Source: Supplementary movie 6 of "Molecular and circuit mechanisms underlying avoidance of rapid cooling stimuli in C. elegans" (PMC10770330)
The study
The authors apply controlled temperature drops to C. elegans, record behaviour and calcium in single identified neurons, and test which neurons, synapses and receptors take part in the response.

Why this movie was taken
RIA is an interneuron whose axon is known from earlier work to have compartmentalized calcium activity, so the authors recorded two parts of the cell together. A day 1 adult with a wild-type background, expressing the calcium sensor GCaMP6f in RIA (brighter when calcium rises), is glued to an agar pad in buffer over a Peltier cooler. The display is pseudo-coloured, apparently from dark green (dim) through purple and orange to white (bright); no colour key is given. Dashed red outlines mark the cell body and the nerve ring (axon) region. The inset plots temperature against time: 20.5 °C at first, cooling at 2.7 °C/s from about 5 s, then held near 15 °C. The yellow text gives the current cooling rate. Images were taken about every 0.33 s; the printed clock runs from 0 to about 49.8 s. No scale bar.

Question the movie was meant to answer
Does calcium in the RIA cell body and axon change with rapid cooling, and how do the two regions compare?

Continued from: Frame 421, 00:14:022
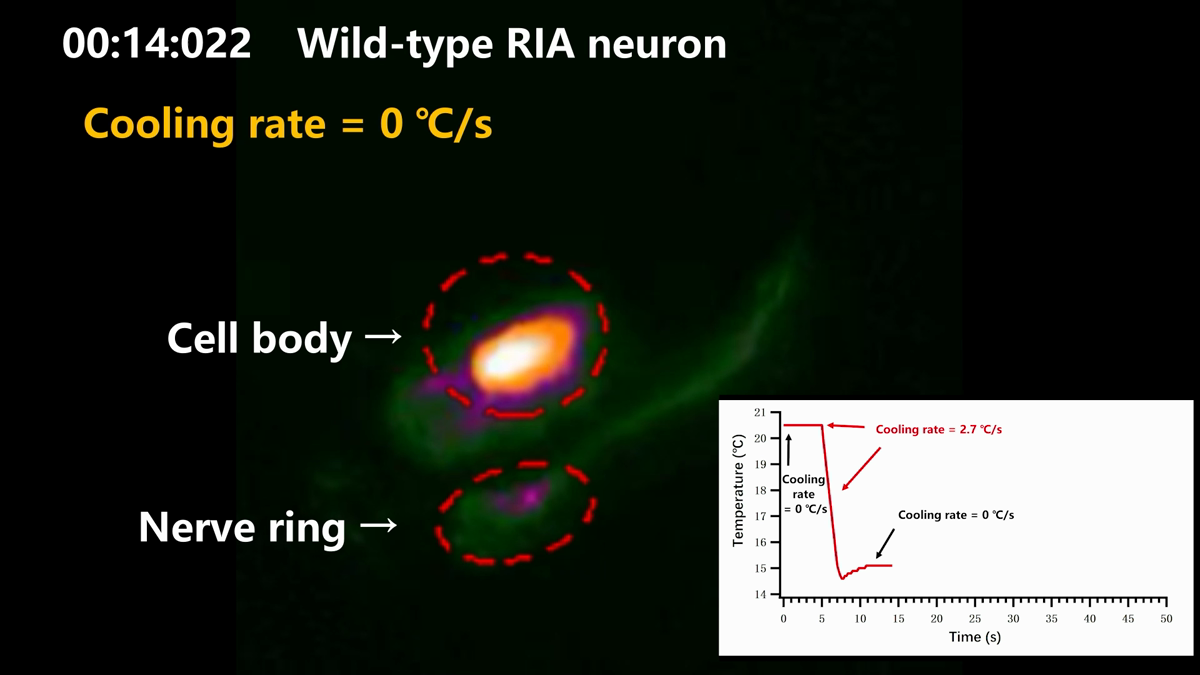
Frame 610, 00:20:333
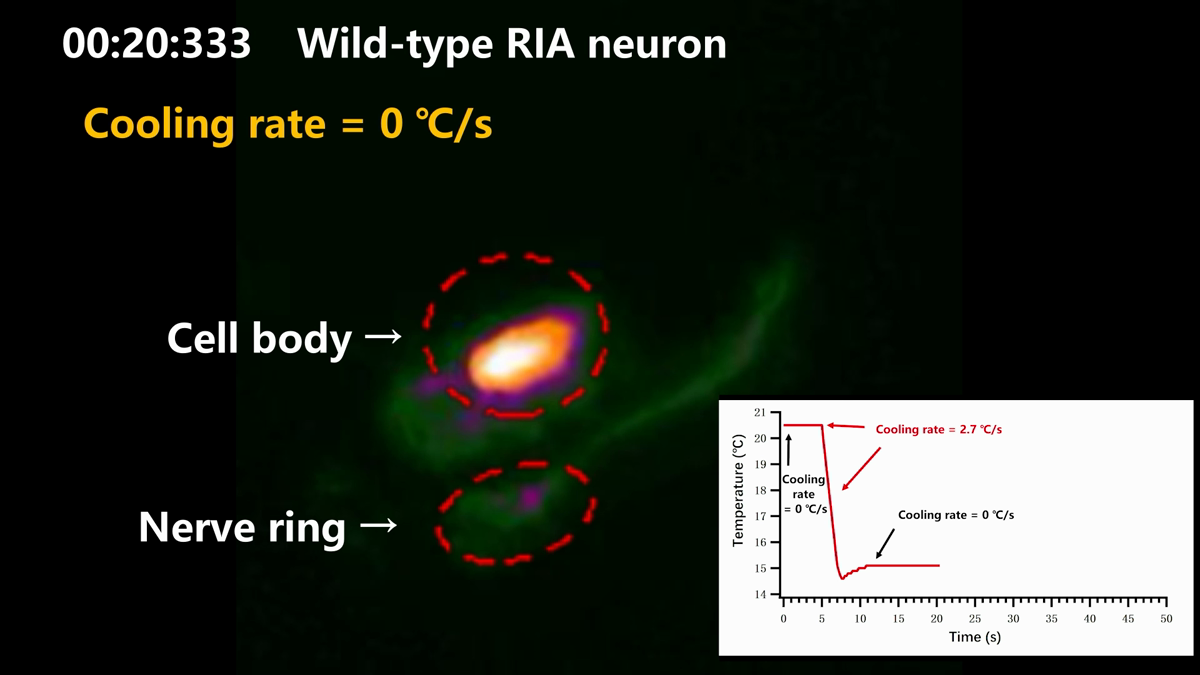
RIA's soma is back at about its pre-cooling signal, but the axon is not: its GCaMP6f patch in the nerve ring fades slowly through more than 6 s at a steady 15.1 °C and ends as a small spot still holding about two fifths of its peak rise. Neither compartment shows a second calcium rise, and the fall is slower than it was between 10.4 and 14 s.

The lingering axonal signal could be calcium that clears slowly in that stretch, or weak continuing input to it. Because the head lies in a different position than before the response, part of it could also be a stretch now in better focus; the curved process, which likewise stays brighter than before cooling and barely fades, fits that idea. Slow bleaching could explain some of the loss in the soma and its tapered end.

No new event occurs in the cold, which supports an adapting response to the drop with a slow axonal tail. The cell barely moves here, so the slow fading itself is unlikely to be a focus artefact. One trial still cannot exclude a spontaneous event that happened to follow cooling.

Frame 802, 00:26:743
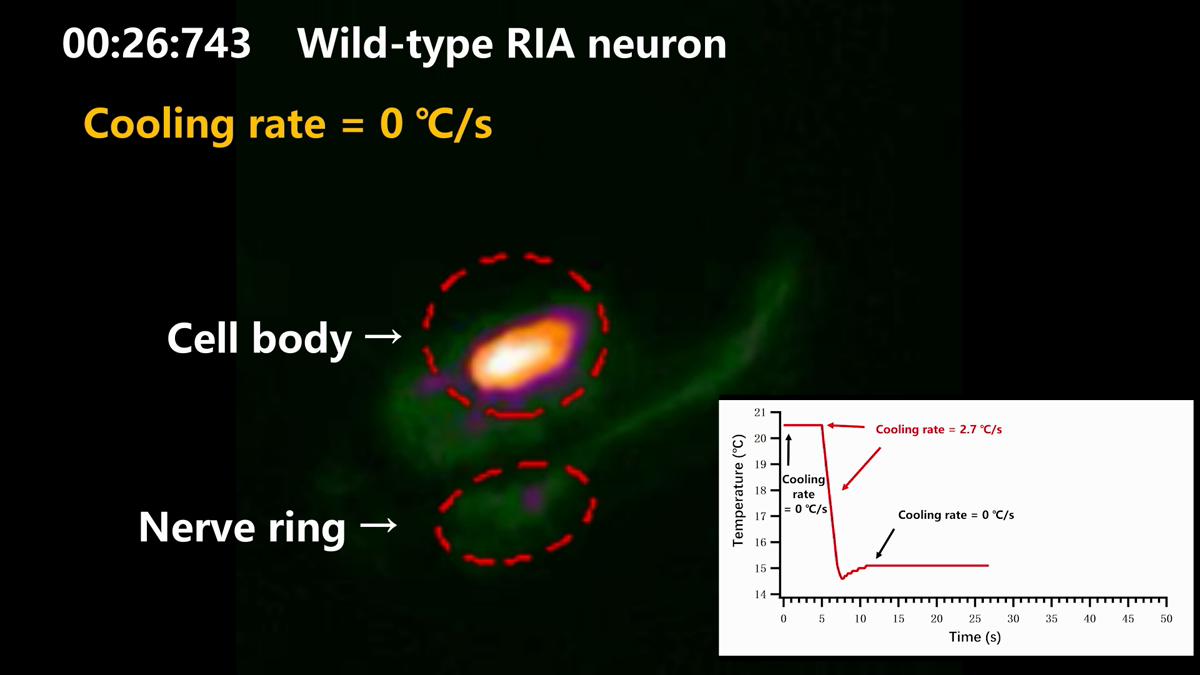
RIA shows no new calcium rise in either compartment over another 6.4 s at a steady 15.1 °C, and its axon goes on recovering. The axon's GCaMP6f spot in the nerve ring shrinks and dims gradually, without moving, until roughly a quarter of its peak rise remains. The soma's bright core narrows a little over the same period, and the dim signal beside its tapered end also weakens.

Bleaching can account for the slow loss in the soma, but it should dim both compartments in proportion, and the axon loses several times the soma's fraction. A long tail of calcium clearance, or of fading input, in the axon is therefore the likelier main cause there. The cell hardly moves, so drift is a less likely cause, but a slow focus change is possible. RIA has now gone about 16 s since its decline began without another visible transient. Frequent spontaneous activity is therefore a less likely explanation for the earlier response, although a rare spontaneous event remains possible.

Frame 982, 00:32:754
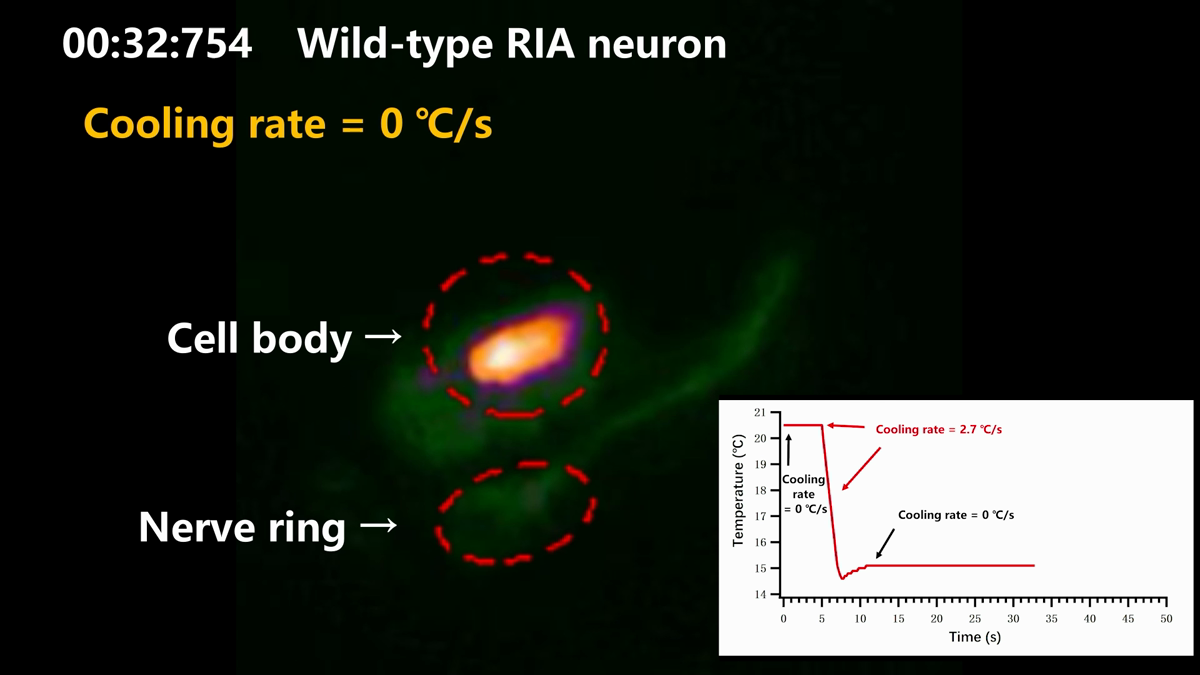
RIA remains without a new calcium rise through another 6 s at 15.1 °C, and its axon completes its return. The axon's last GCaMP6f spot fades, fastest after about 29 s, until it barely stands out from the rest of the nerve ring, at about the level seen just before the response. The soma's brightest core shrinks and dims a little. There is no abrupt step that would suggest a discrete inhibitory event.

This decline is much slower than GCaMP6f's own decay after a calcium transient, so sensor kinetics cannot explain it. Bleaching probably takes some signal from both compartments, but the axon loses nearly four times the soma's fraction, so the end of a slow calcium tail is a better explanation for the axon. The cell begins to drift slightly after about 29 s, and the curved process dims then too, so a focus change may have sharpened the final fall.

The axon's main rise thus remains confined to the seconds after the temperature drop, its recovery takes more than 20 s, and continued cold does not visibly renew it.

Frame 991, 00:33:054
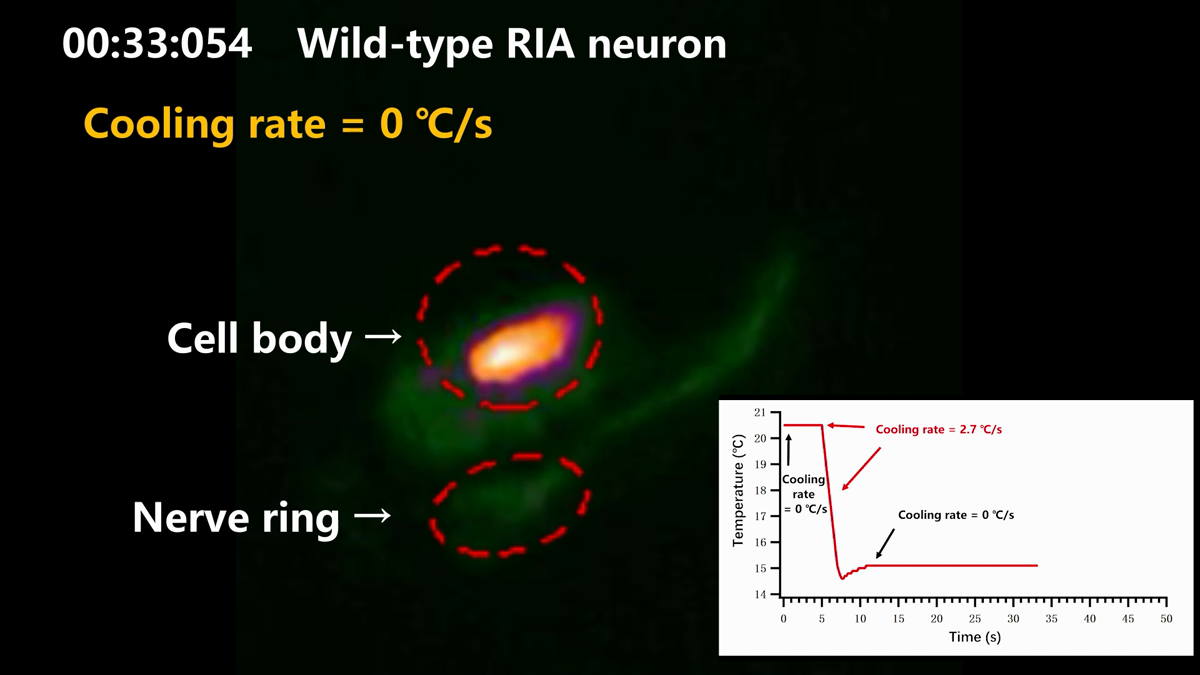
RIA shows no detectable calcium change in either compartment over this 0.3 s, about 28 s after cooling began and with temperature steady at 15.1 °C. GCaMP6f in the soma keeps the same bright core and dim rim, and the axon's spot in the nerve ring remains barely visible; any small difference in it is within frame-to-frame variation. The interval spans about one new image, so it neither adds to nor weakens the case for slow bleaching.

The dashed outlines have been moved again, while the soma, the axon and the curved process stay in place. The axon's faint spot therefore sits differently within its outline without calcium having shifted along the neurite, and the worm has not visibly moved its head. RIA probably remains near rest, with low calcium influx balanced by extrusion.

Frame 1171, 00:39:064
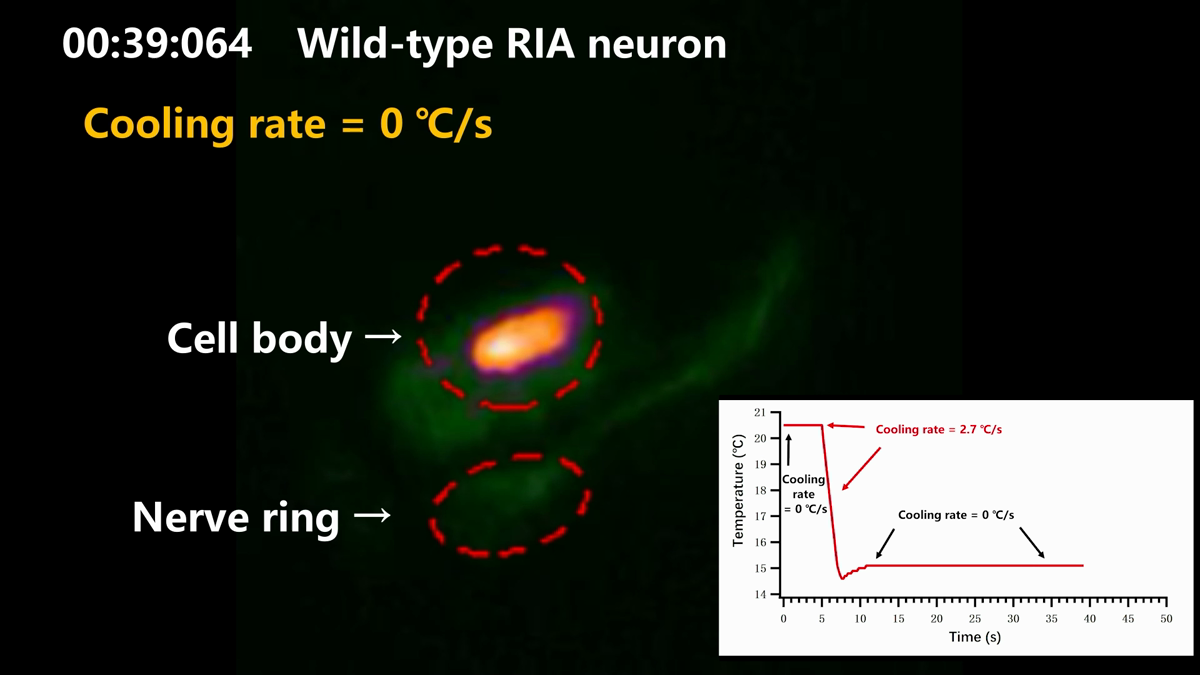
RIA stays at rest through another 6 s at 15.1 °C, with no calcium transient in either compartment up to about 34 s after cooling began. The soma's brightest GCaMP6f core dims gradually and its bright zone narrows slightly, while the axon's last spot fades a little, to hardly more than the dim signal around it in the nerve ring. The two compartments now lose a similar small fraction of their signal, with no abrupt step, which is what bleaching of the sensor should do; a small fall in resting calcium could add to it.

Throughout the interval the soma and axon drift slowly together, by nearly a tenth of the soma's length, so part of the dimming could be a change in position or focus. No axonal calcium rise accompanies this drift, but so slow a movement may not involve the head motor neurons at all, and it is a weak test of motor feedback to RIA. The long quiet period again limits the rising phase of the response to the seconds after the temperature drop.

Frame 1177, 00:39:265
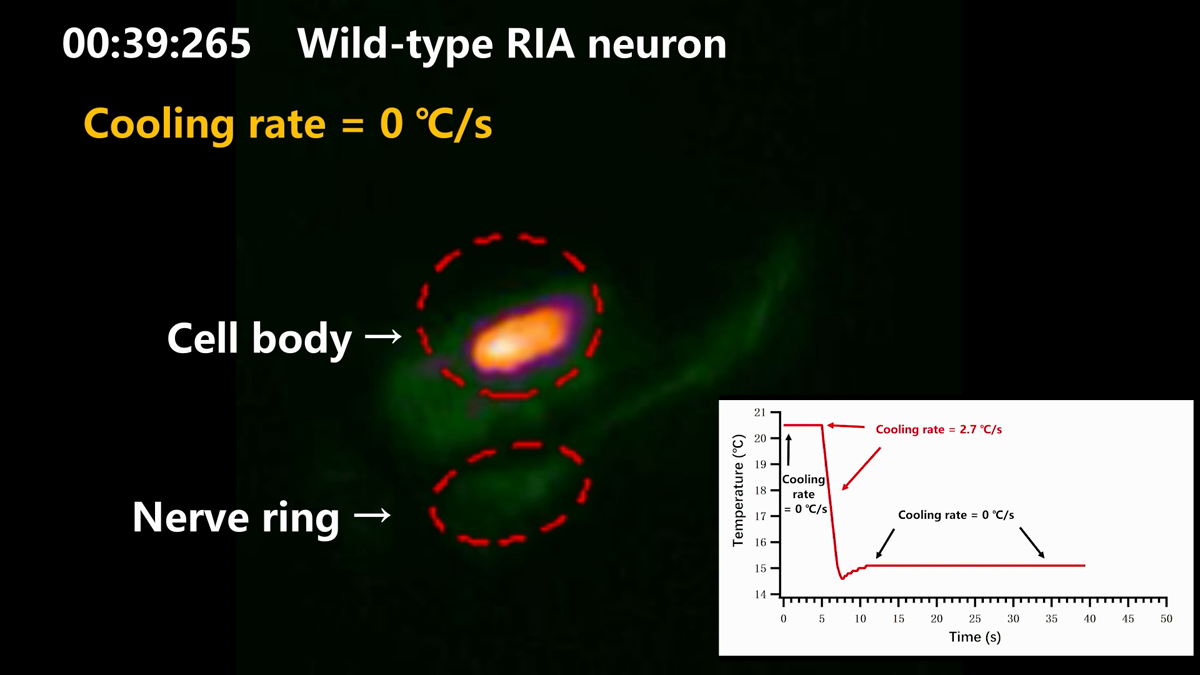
RIA shows no detectable calcium change in either compartment over this 0.2 s, about 34 s after cooling began and with temperature steady at 15.1 °C. GCaMP6f in the soma keeps the same bright core and rim, and the axon remains barely distinguishable from the dim signal around it in the nerve ring. The interval is shorter than the roughly 0.33 s between images, so it holds at most one new image and cannot test whether the slow decline, probably bleaching, continues.

The dashed outlines have been redrawn while the soma, axon and curved process stay essentially in place, so the faint axonal signal has not travelled along the neurite and this is not a head movement. RIA probably remains at rest, with small resting calcium influx matched by extrusion.

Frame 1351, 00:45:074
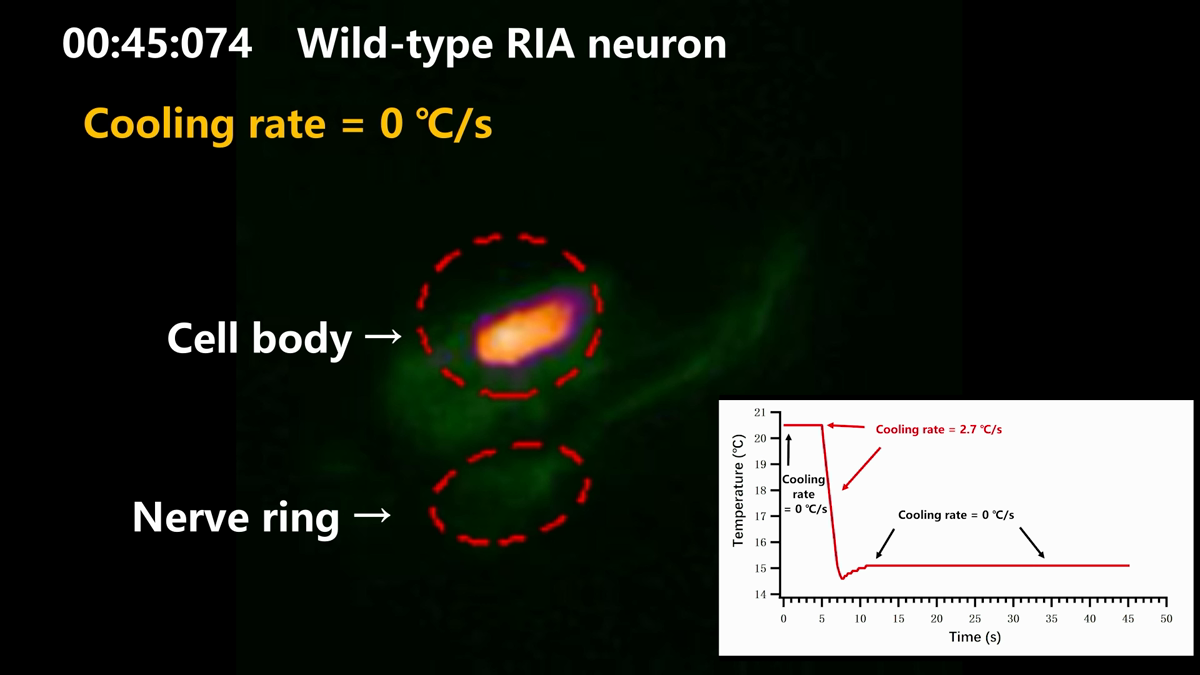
RIA remains at rest through nearly 6 s more at 15.1 °C, with no calcium transient in either compartment up to about 40 s after cooling began. The soma's brightest GCaMP6f core fades gradually and its bright zone shortens slightly, while the axon stays barely distinguishable from the dim signal around it in the nerve ring. With no abrupt step, this still fits slow bleaching best, perhaps with a small fall in resting calcium. The axon is now so near the bottom of the display that a further loss there would be hard to see, so the soma's more visible dimming does not mean its calcium is falling faster.

The soma, axon and curved process drift very slightly together, so a position or focus change could add to the dimming. RIA's axon has not responded again during more than 30 s of steady cold, as expected if its earlier response was to the temperature drop and then adapted, though one trial cannot prove that link.

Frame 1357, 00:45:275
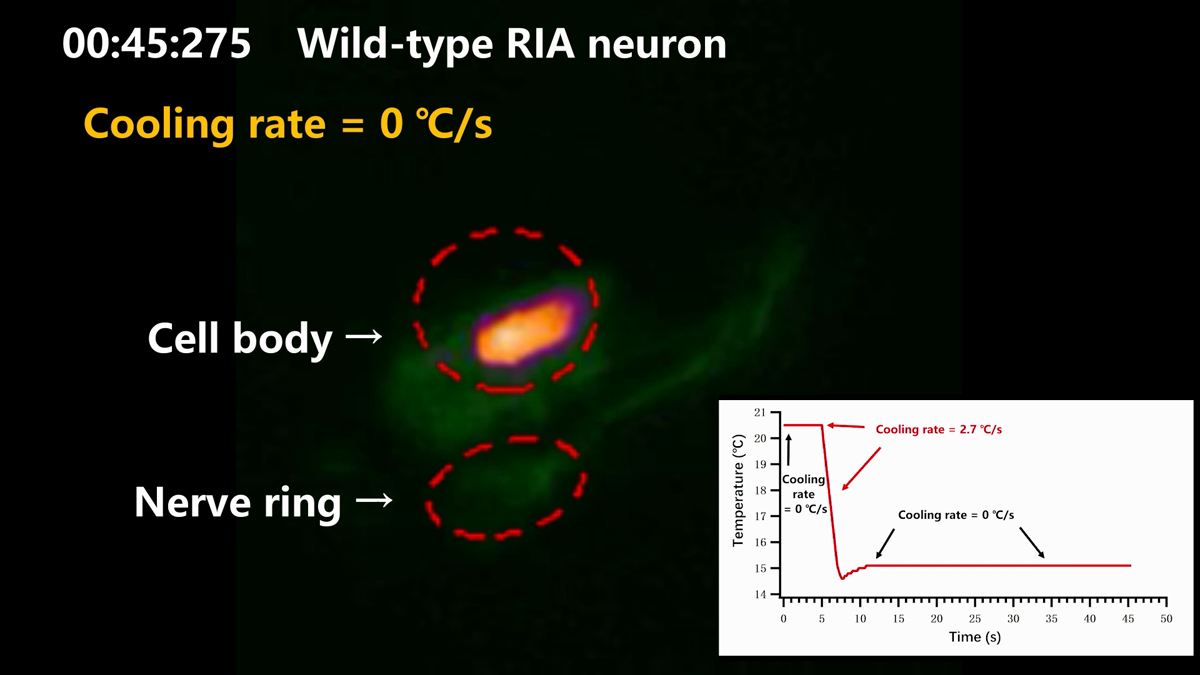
RIA shows no detectable calcium change in either compartment over this 0.2 s, about 40 s after cooling began and with temperature steady at 15.1 °C. GCaMP6f in the soma keeps the same bright core and dim rim, and the axon stays barely distinguishable from the dim signal around it in the nerve ring. The interval is shorter than the roughly 0.33 s between images, so it holds at most one new image and says nothing about whether the slow decline, probably bleaching, goes on.

The dashed outlines have been redrawn again while the soma, axon and curved process stay in place, so neither a head movement nor a shift of calcium along the neurite has occurred. RIA probably remains at rest, with a small calcium influx balanced by extrusion.

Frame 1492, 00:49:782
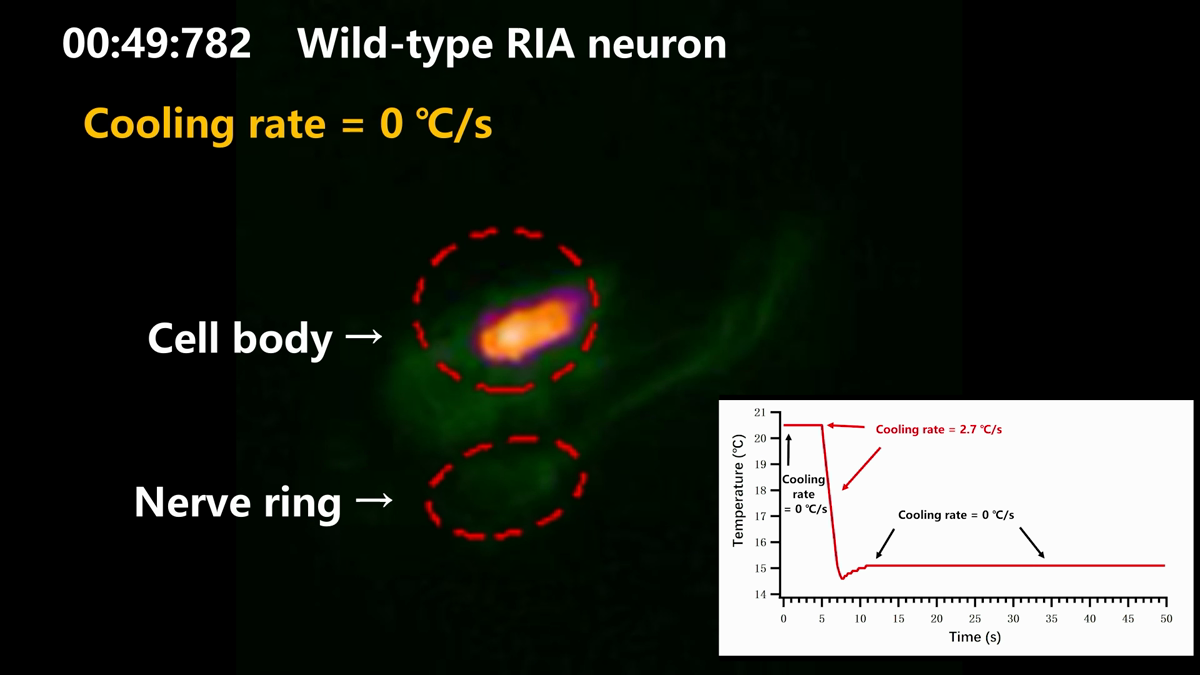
RIA ends the recording at rest, with no second calcium transient in either compartment up to about 45 s after cooling began, while temperature holds at 15.1 °C. The soma's brightest GCaMP6f core fades and narrows marginally, with the last image slightly smaller but no abrupt step, and the axon stays almost lost in the dim signal of the nerve ring. The cell hardly moves, so bleaching remains the likeliest cause, with a small fall in resting calcium possible.

Across the movie, RIA gave one clear transient in both compartments. The axon began to climb about 2.4 s after cooling started and the soma about half a second later; both peaked near 5 s. The soma was back at its pre-cooling signal by about 15 s after cooling began, whereas the axon still held more than half of its rise at 9 s and took until about 28 s to lose it, despite continued cold. The axon's change was far larger relative to its own baseline. This fits delayed, adapting synaptic drive that engages the whole cell and outlasts in the axon, but a single trial without an uncooled control or a circuit mutant cannot establish the cause or identify the inputs.

